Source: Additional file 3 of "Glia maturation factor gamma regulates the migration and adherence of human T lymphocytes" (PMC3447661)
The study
The authors ask what glia maturation factor gamma (GMFG), a protein related to actin-regulating ADF-domain proteins, does in human T lymphocytes. They lower its level with lentiviral shRNA in T cell lines and in IL-2 dependent T cells grown from the blood of healthy donors, then study how the cells behave.

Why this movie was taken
It is one of four example clips of GMFG-knockdown (GMFG-KD) primary T lymphocytes on a fibronectin-coated surface; a fifth clip shows a control cell. The frames are a small single-panel greyscale crop that looks like transmitted light with relief shading (the imaging mode of the clips is not stated); no fluorescent marker is described. Other cells are partly in view. There are 116 frames of 68 by 64 pixels. Frame interval, scale, and whether the chemokine SDF1 (CXCL12) was added to this clip are not stated.

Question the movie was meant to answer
How do the shape and position of a T cell with reduced GMFG change over time on fibronectin?

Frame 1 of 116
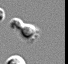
The central T lymphocyte is already polarised at the start. Its thick, rounded body, which probably holds the nucleus, narrows at a waist into a knobbed extension that resembles a uropod, the contractile rear of a crawling T cell. At the opposite end several small, thin projections spread onto the fibronectin and are probably actin-driven protrusions forming a leading edge. A single frame cannot prove which end leads, and small blebs could look similar. The two neighbours, only partly in view, show smoother, rounder outlines.

In other work, T cells crawl by growing Arp2/3-branched actin at the front, gripping fibronectin through β1 integrins (α4β1 and α5β1), and using myosin II to squeeze the rear and release its adhesions. GMF proteins bind Arp2/3, take apart actin branches and inhibit new branching, so they help recycle the network. With less GMFG, branches might persist and protrusions turn over poorly, or adhesions might release abnormally.

The movie tests whether this cell can keep one front, pull its rear along and change position. Its polarised shape shows that knockdown, which usually leaves some protein, has not abolished asymmetry; whether that asymmetry produces travel is still unknown.

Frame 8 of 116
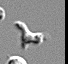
The T cell is exploring with several competing fronts, then putting more of its body into one of them. The projections at the end away from the knob first gather into a pointed front, then separate into finger-like processes and resolve into two diverging arms. By frame 8 one arm has thickened as cell contents enter it, with faint, thin protrusions at its tip, while the other is a shorter side spike. Actin probably pushes both arms out, and limited membrane and cytoplasm, or stronger adhesion, may favour the winner.

The cell's centre has moved toward these arms by about a quarter of its length, supporting the earlier reading of front and rear. The knob has thinned into a tapered tail whose end follows, but only about two-thirds as far, so the cell travels and lengthens together. Rear adhesions that release slowly, or weak myosin II squeezing, could explain the lag. Low GMFG might prolong actin branches, but normal T cells also split their fronts. The neighbours stay rounded and in place, though the lower one shows a fine spike at frame 8.

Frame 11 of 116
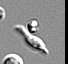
The T cell has settled its contest between fronts: the side spike shrinks to a corner and is absorbed, while the favoured arm lengthens, bends toward the losing arm's side and takes in the bulk of the cell body. The tip alternates between extending and filling, sharpening first, then blunting as the thick body moves up behind it, then pushing out a new point. Actin growth probably drives each extension, and myosin II squeezing may push the contents forward. The spike's quick loss shows that this knockdown cell can still dismantle a protrusion.

The rear keeps up poorly. The tail's end swings slightly sideways but barely advances, so the cell becomes a long spindle. A persistent rear adhesion would explain this, though weak contraction remains possible.

A rounded, highly refractile body appears abruptly beside the tail, probably a floating cell or fragment; the T cell's turn began before it arrived. The lower neighbour loses its fine spike by frame 10 and stays round.

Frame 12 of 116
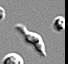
The T cell is steering more than advancing. Its front tip swings toward the lower neighbour's side while end-to-end length barely changes, so the spindle bows into an arc. Actin may be growing on one flank of the tip as the other withdraws, or a weakly attached tip may simply have pivoted; a single step cannot separate these.

The contents now form two parts: a thick rear portion, probably holding the nucleus, and a smaller swelling behind the tip, with an indentation on the inner side of the bend. Cytoplasm may be entering the front ahead of the stiffer nucleus, or local cortical contraction may be pinching the cell. The tail's end shifts only slightly, consistent with continued anchorage.

The refractile body has left the tail, and a similar round one now lies at the far side, possibly the same one. It was therefore drifting or only loosely attached, not settling as I suggested. The other neighbours remain round and nearly still.

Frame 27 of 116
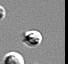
The T cell loses its elongated polarity and gathers itself into a compact, nearly round form. The front fails first: by frame 15 the long arm and its swelling have been drawn into the body, leaving a thin spike at a new angle. Short fronts re-form at frames 17, 19 and 24, then shrink, so protrusion still starts but does not last.

The tail keeps its own swelling behind a tight neck, probably a contractile waist, until the neck opens and the contents merge by frame 19. The tail's end then comes in, moving forward by about half the rounded cell's diameter by frame 26 and leaving only small projections on that side at frame 27. The earlier rear anchorage was therefore temporary, and wholesale failure of contraction now seems unlikely. Myosin II tension with loosening integrin grip could explain the collapse, and the highly refractile body suggests a taller, less spread cell.

The cell's centre hardly moves while both ends converge on it. Even so, the rear's arrival makes good the earlier extension: the centre now lies a little over half a rounded diameter ahead of where it began, so this is one short, unrepeated step followed by rounding up. Low GMFG may shorten the life of fronts, but normal T cells also pause and round. The neighbours stay round; the drifting body has gone.

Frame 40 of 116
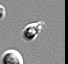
The T cell leaves its rounded state almost at once but cannot hold one polarity axis, so it keeps reshaping around nearly the same spot. By frame 31 it regrows a process on the former tail side. At frame 33 its body lies toward that side, the process is gone and a cluster of short projections sticks out opposite. By frame 36 it is a spindle drawn out at both ends, then it rounds again with a thin process on the former tail side. At frame 40 it sends a knobbly extension, with faint thin protrusions at its tip, in a new direction away from both neighbours.

The body rocks back and forth, ending less than one cell width away. Actin assembly and contraction therefore both seem active but poorly coordinated in space; weak grip on fibronectin could also waste each push. Some processes may be retraction tails rather than fronts, so my earlier fixed front and rear labels no longer apply. Low GMFG could destabilise polarity, but this clip alone cannot show it. The neighbours stay round; their slight shared shift is slow drift of the field, not crawling.

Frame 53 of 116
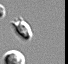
The T cell keeps replacing its protrusions without holding a direction, then abruptly rebuilds its polarity along a new axis. The knobbly extension is gone by frame 42, when the cell is rounder with small spikes on the side facing the lower neighbour. Two long, parallel processes at frame 44 have gone by frame 47, and ragged projections then appear toward the upper neighbour, next on the opposite side. By frame 53 the cell is a smooth spindle with a pronged end toward the upper neighbour. Its body has moved about half a cell length that way since frame 51, so this end is probably a front.

A waist divides the body into two lobes at frame 44, is not evident at frames 45 and 46 while the cell is compact, and returns from frame 47 to 51, when the larger lobe probably holds the nucleus and the division outlasts individual protrusions. Local myosin II contraction could form it. Such quick losses argue against low GMFG simply freezing protrusions; unstable polarity or weak adhesion fits better. The neighbours stay round.

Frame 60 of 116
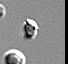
The T cell builds a substantial front, but the front gives way and the cell collapses back toward its rear. At frame 54 the prongs have become one long process with a faint, thin sheet beside it. By frame 55 that side is a broad lobe joined to the body by a shallow waist, and by frame 56 the bulk of the cell has moved into it, so this end was indeed a front, probably pushed out by branched actin and then filled with cytoplasm.

The opposite end barely moves meanwhile, so the cell stretches more than it advances. By frame 57 the lobe is gone, the body has recoiled away from the upper neighbour by nearly half a rounded diameter, and a thin process points off the old axis; it too is lost by frame 58. Recoil in this direction suggests that the front gripped fibronectin less firmly than the rear when myosin II tension pulled on both.

The cell is then nearly round at frame 59, with a faint thin rim, and clefted at frame 60, perhaps from membrane folds or uneven cortical contraction. Protrusion works here, but does not become lasting travel. The neighbours stay round.

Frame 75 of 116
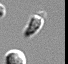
The T cell rebuilds a front and keeps polarity for longer than before, but it swings that front around an anchored rear instead of travelling. From its rounded state it extends a pointed process past the upper neighbour by frame 63, with the thick body behind it and a narrow-necked tail. The front turns ragged and leans toward that neighbour at frame 65, is gathered back at frame 67, broadens at frame 70, then points away from it at frame 73.

The tail's end stays almost fixed throughout, so integrin adhesions there probably act as a hinge. This weakens my suggestion of weak grip overall; uneven grip, firmer at the rear, fits better. The neck is gone by frame 75, as tail contents probably merge into the body, yet the end has not clearly detached.

A faint, thin sheet now lies ahead of the body where the filled tip had been, either an actin-driven lamellipodium or a tip flattened as its contents withdrew. Low GMFG thus still permits polarity and steering here. The neighbours stay round.

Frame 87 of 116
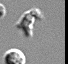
The T cell spreads a broad front across its axis but still cannot free its rear. The front first swings away from the upper neighbour at frame 77, then back by frame 79. At frame 81 the body is rounded above a tight neck, with faint, thin protrusions ahead. These precede a wide, angular front at frame 83, favouring actin-driven growth over membrane left behind by withdrawing contents. By frame 85 the front is a hammerhead with two opposed arms, probably a branched-actin sheet pulling itself sideways. By frame 87 the arm nearer the upper neighbour has given way to a corner farther back, and the front curves into a hook.

The tail's end stays put throughout, so the hinge holds: the merging at frame 75 was not the start of rear release. Tension between opposed arms and an anchored tail could explain why spreading brings so little travel. Low GMFG might favour such broad fronts by sparing actin branches, but normal T cells also fan out. The neighbours stay round.

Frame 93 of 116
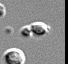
The T cell commits to the surviving arm of its front and moves most of its contents into it, while its rear still holds. In one step, by frame 88, the hook swings away from the upper neighbour into a long arm, bending the cell sharply at the base of the tail. A faint, thin sheet ahead of the tip at frames 89 and 90 suggests actin is still driving the leading edge. The bulk, probably including the nucleus, shifts to the far end by frame 90, leaving a thinner bridge.

The arm then shortens and thickens by frame 91, and a tight waist separates a large front lobe from a smaller rear one. Myosin II contraction probably forms this waist. By frame 93 the tail has rounded up with its end nearly in place, and the front carries only a small knob. The body has pivoted about its hinge: mass moves forward, but rear release remains unfinished.

A small, blurred body drifts in only after the turn, so it did not trigger it.

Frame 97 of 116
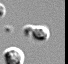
The T cell partly frees its rear, but loses its front before this becomes much travel. By frame 94 the small knob has opened into a ragged, thin fringe, probably a ruffling, actin-driven lamellipodium. In the same step the tail's end slides forward by roughly a seventh of the cell's length. The hinge has therefore slipped: its adhesions probably yielded or were rebuilt nearer the body under myosin II tension.

The front lobe advances behind a faint sheet at frame 95. The sheet shrinks to a remnant on one flank by frame 96, and the lobe ends smooth and blunt at frame 97, drawn back and tilted toward the lower neighbour's side. The rear lobe has shrunk, so its contents probably flowed forward, although a neck persists.

The tail's end also eases back slightly, so net gain is small and the cell mainly shortens. Low GMFG here permits ruffling and some rear release, but not a lasting front. The lower neighbour pushes out a pointed corner at frames 95 and 96, so it is not inert.

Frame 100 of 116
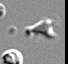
The T cell rebuilds a front almost at once and fans it out along the same general axis, so the loss at frame 97 was a brief retraction, not a collapse of polarity. By frame 98 the blunt lobe tapers toward a faint, thin protrusion at its tip. By frame 99 the front is broad, with a thin corner reaching out on the lower neighbour's side, and by frame 100 the cell is a flattened wedge whose wide edge is notched between two corners. Branched actin probably pushes this edge out, and the notch may mark a local stall or a front beginning to split.

The rear lobe is reduced to a small knob that stays nearly in place, so the cell again lengthens more than it travels. The earlier slip therefore did not free the tail, and renewed grip there is likely. Low GMFG might favour a broad front, but normal T cells fan out too.

The small body drifts nearer the tail without touching it, after the front has already begun to re-form.

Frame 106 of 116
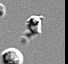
The T cell resolves its notched front, then retracts and pivots about its rear instead of travelling. At frame 101 a thin, curved sheet bulges from the notch and the corner away from the lower neighbour, probably a lamellipodium built by branched actin. The sheet gives way to a smooth, thicker front by frame 103 while the opposite corner withdraws. The notch was therefore not a lasting split.

By frame 104 the body has shortened, probably through myosin II tension. At frame 105 a faint fringe appears ahead of it, and by frame 106 the body has swung toward the upper neighbour's side, becoming angular with short projections. New protrusion there may steer the cell, while contraction rotates it about the anchored tail. The small tail knob shifts only slightly, supporting the hinge.

The drifting body reaches the tail by about frame 103 and stays there, so mechanical influence on the turn cannot be excluded. Low GMFG here still permits rapid front remodelling.

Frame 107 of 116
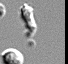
The T cell turns its angular, contracted body into a thick, filled front in a single step, throwing it past the upper neighbour while its rear holds. The corner that pointed away from that neighbour is gone, and the new axis runs along the side the body had begun swinging toward at frame 106. This supports the idea that protrusion there was steering the cell. Branched actin probably opened the way, and the knob at the tip and faint, thin fringe on the flank facing the neighbour suggest it is still active. The uniform thickness suggests that cytoplasm, and probably the nucleus, followed quickly, perhaps driven by myosin II squeezing from behind.

The tail knob barely moves, so most of the gain is again stretch plus pivot about an anchored rear. Low GMFG here does not prevent a fast, large extension.

The drifting body slides sideways along the rear and now lies just off it, so it was at most loosely attached and is less likely to have pulled the cell round.

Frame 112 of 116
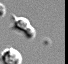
The T cell fails to turn its large extension into travel: it draws the front back toward its anchored rear, then swings it toward the upper neighbour. The tip first sharpens at frame 108 and leans that way by frame 109, while the body shortens into a smooth, thick capsule by frame 111, probably through myosin II tension. The tail's end barely moves and swells as its neck disappears, so contents probably flow backward while the adhesions hold.

The largest pivot comes in one step, by frame 112. A thin spike then points at the upper neighbour, a faint sheet spreads on the adjacent flank, and a waist again divides the body. The sheet is probably new actin-driven protrusion, but the spike could be a retraction fibre. Low GMFG here permits repeated front renewal without productive rear release.

The drifting body moves away throughout, so it did not pull this turn. The lower neighbour sends up a short spike at frame 111 and is notched at frame 112, showing active remodelling of its surface.

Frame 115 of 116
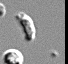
The T cell abandons the protrusions facing the upper neighbour and extends a new front from the opposite corner, again turning about its held rear. By frame 113 the spike has shrunk to a small stub and the flank sheet has largely faded, so neither became a lasting front. The spike's quick loss fits a retraction fibre or a short-lived filopodium.

A ragged, faint sheet then spreads at the tip by frame 114, probably a branched-actin lamellipodium, and by frame 115 it is a thicker, knobbed end on a long, curved body. The waist has smoothed out, so cytoplasm probably flows forward more freely. The tail's end barely shifts, and certainly does not follow, so the gain is stretch and pivot rather than travel.

Near the clip's end, this knockdown cell still builds, dismantles and fills fronts readily; coupling them to rear release looks like its weak step. Without the control, that cannot be assigned to low GMFG. The lower neighbour pushes out one more corner at frame 113, then rounds up again.

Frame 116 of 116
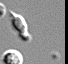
The T cell ends the clip with another front renewal, shifting toward the upper neighbour while its rear lags. In a single step, the knobbed tip becomes a long, tapering process that nearly reaches that neighbour, and the thick body moves the same way by about a third of the rounded cell's diameter. The turn away from that neighbour at frame 115 was therefore only a brief detour. Actin probably extends the process, and cytoplasm, perhaps with the nucleus, moves up behind it, although a spike this thin could also be what remains as the broader tip narrowed.

A waist reappears, probably through local myosin II contraction, leaving a small rear lobe that follows only about half as far as the body. A faint, thin flap now fringes that lobe where the rear lay a step earlier, perhaps membrane still stuck to fibronectin as the contents move on. This fits an adhesive rear that gives a little, but no full release is seen.

Across the clip, this knockdown cell changes shape and axis readily but turns little of it into lasting travel. Whether low GMFG causes that needs the control cell. The neighbours stay round.

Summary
A crawling T cell must extend an actin-driven front, grip fibronectin through integrins and use myosin II to bring its rear along. This GMFG-knockdown cell repeatedly manages the first step but rarely completes the last. It begins polarised (frame 1), lets competing fronts resolve into one (frames 8–11), then draws in both ends and rounds up (frame 27). That opening sequence is a short completed step: the rear comes in and the cell's centre gains a little over half a rounded-cell diameter. The cell then repolarises along changing axes (frames 31–53), fills a broad front by frame 56, and collapses rearward by frames 57–59, giving the gain back.

From about frame 61 it keeps polarity longer, but swings its front around a nearly stationary tail. The front spreads into a hammerhead at frame 85 and a hook at frame 87, then cytoplasm moves into one arm. The tail slips forward briefly at frame 94, without full release. More retractions and pivots follow (frames 106–115), and the cell ends stretched toward the upper neighbour (frame 116). Branched actin, myosin tension and uneven adhesion probably drive this cycle, but none was labelled.

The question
The movie answers the descriptive question clearly for this one cell, but only partly for T cells with reduced GMFG. The cell changes shape continually, from polarised (frame 1) to round (frame 27), spindle-like (frame 53), broad-fronted and hooked (frames 85–87), angular (frame 106) and elongated (frame 116). Its centre ends about a quarter of a rounded-cell diameter from where it began and never strays more than about one diameter. One patch of surface stays covered by the cell in all 116 frames.

The paper's other clips give context. The cells in the three other knockdown clips also remodel vigorously and stay within about 1.2 diameters of their starts. The control cell keeps one leading front and trails a necked, knobbed tail, and its centre is displaced by about ten diameters over 150 steps. That distance cannot all be called crawling: smooth round cells and a loose speck in the control field move the same way at similar rates, so flow or drift contributes. The knockdown clips are also tight crops, which could not contain a far-travelling cell.

The clearer contrast is therefore the control's steadier polarity. The movie still cannot show that low GMFG causes the difference: there is one control example, knockdown in this cell is unmeasured, and SDF1, scale and frame interval are not stated. Speed cannot be calculated.

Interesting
1. The rear acts as a loose hinge through large front swings (frames 61–116): the front's position varies about three times as widely as the tail's. Integrin adhesions may release too slowly there, or rear contraction may be weak. In mouse T cells, losing Mst1 or inhibiting myosin gives multipolar cells and poor uropod detachment (PMC4136924), a similar picture from another cause. I am confident of the hinge, but not of its cause. Imaging tagged adhesions and myosin II by TIRF, with GMFG re-expression and mild integrin blockade, would separate these.

2. A waist recurs and can outlast individual protrusions (frames 44, 47–51, 93, 112, 116). It could be a contractile cortical band, or a constriction beside the stiff nucleus. The control cell also carries a necked tail and sometimes forks its front, so neither feature by itself marks knockdown. I am confident that the waist recurs and unsure of the mechanism. Nuclear dye with a myosin II reporter, plus a non-phototoxic myosin inhibitor, would test this.

3. The neighbours stay mostly round while the central cell remodels, though the lower one makes brief spikes or corners (frames 8–9, 95–96, 110–113). Round cells also appear in the control clip, so rounding is not a sign of knockdown. Activation, adhesion, viability or knockdown level may vary between cells. The contrast is clear, but its cause is a guess. Tracking many cells with a viability dye, then staining each for GMFG and active integrin, would test it.

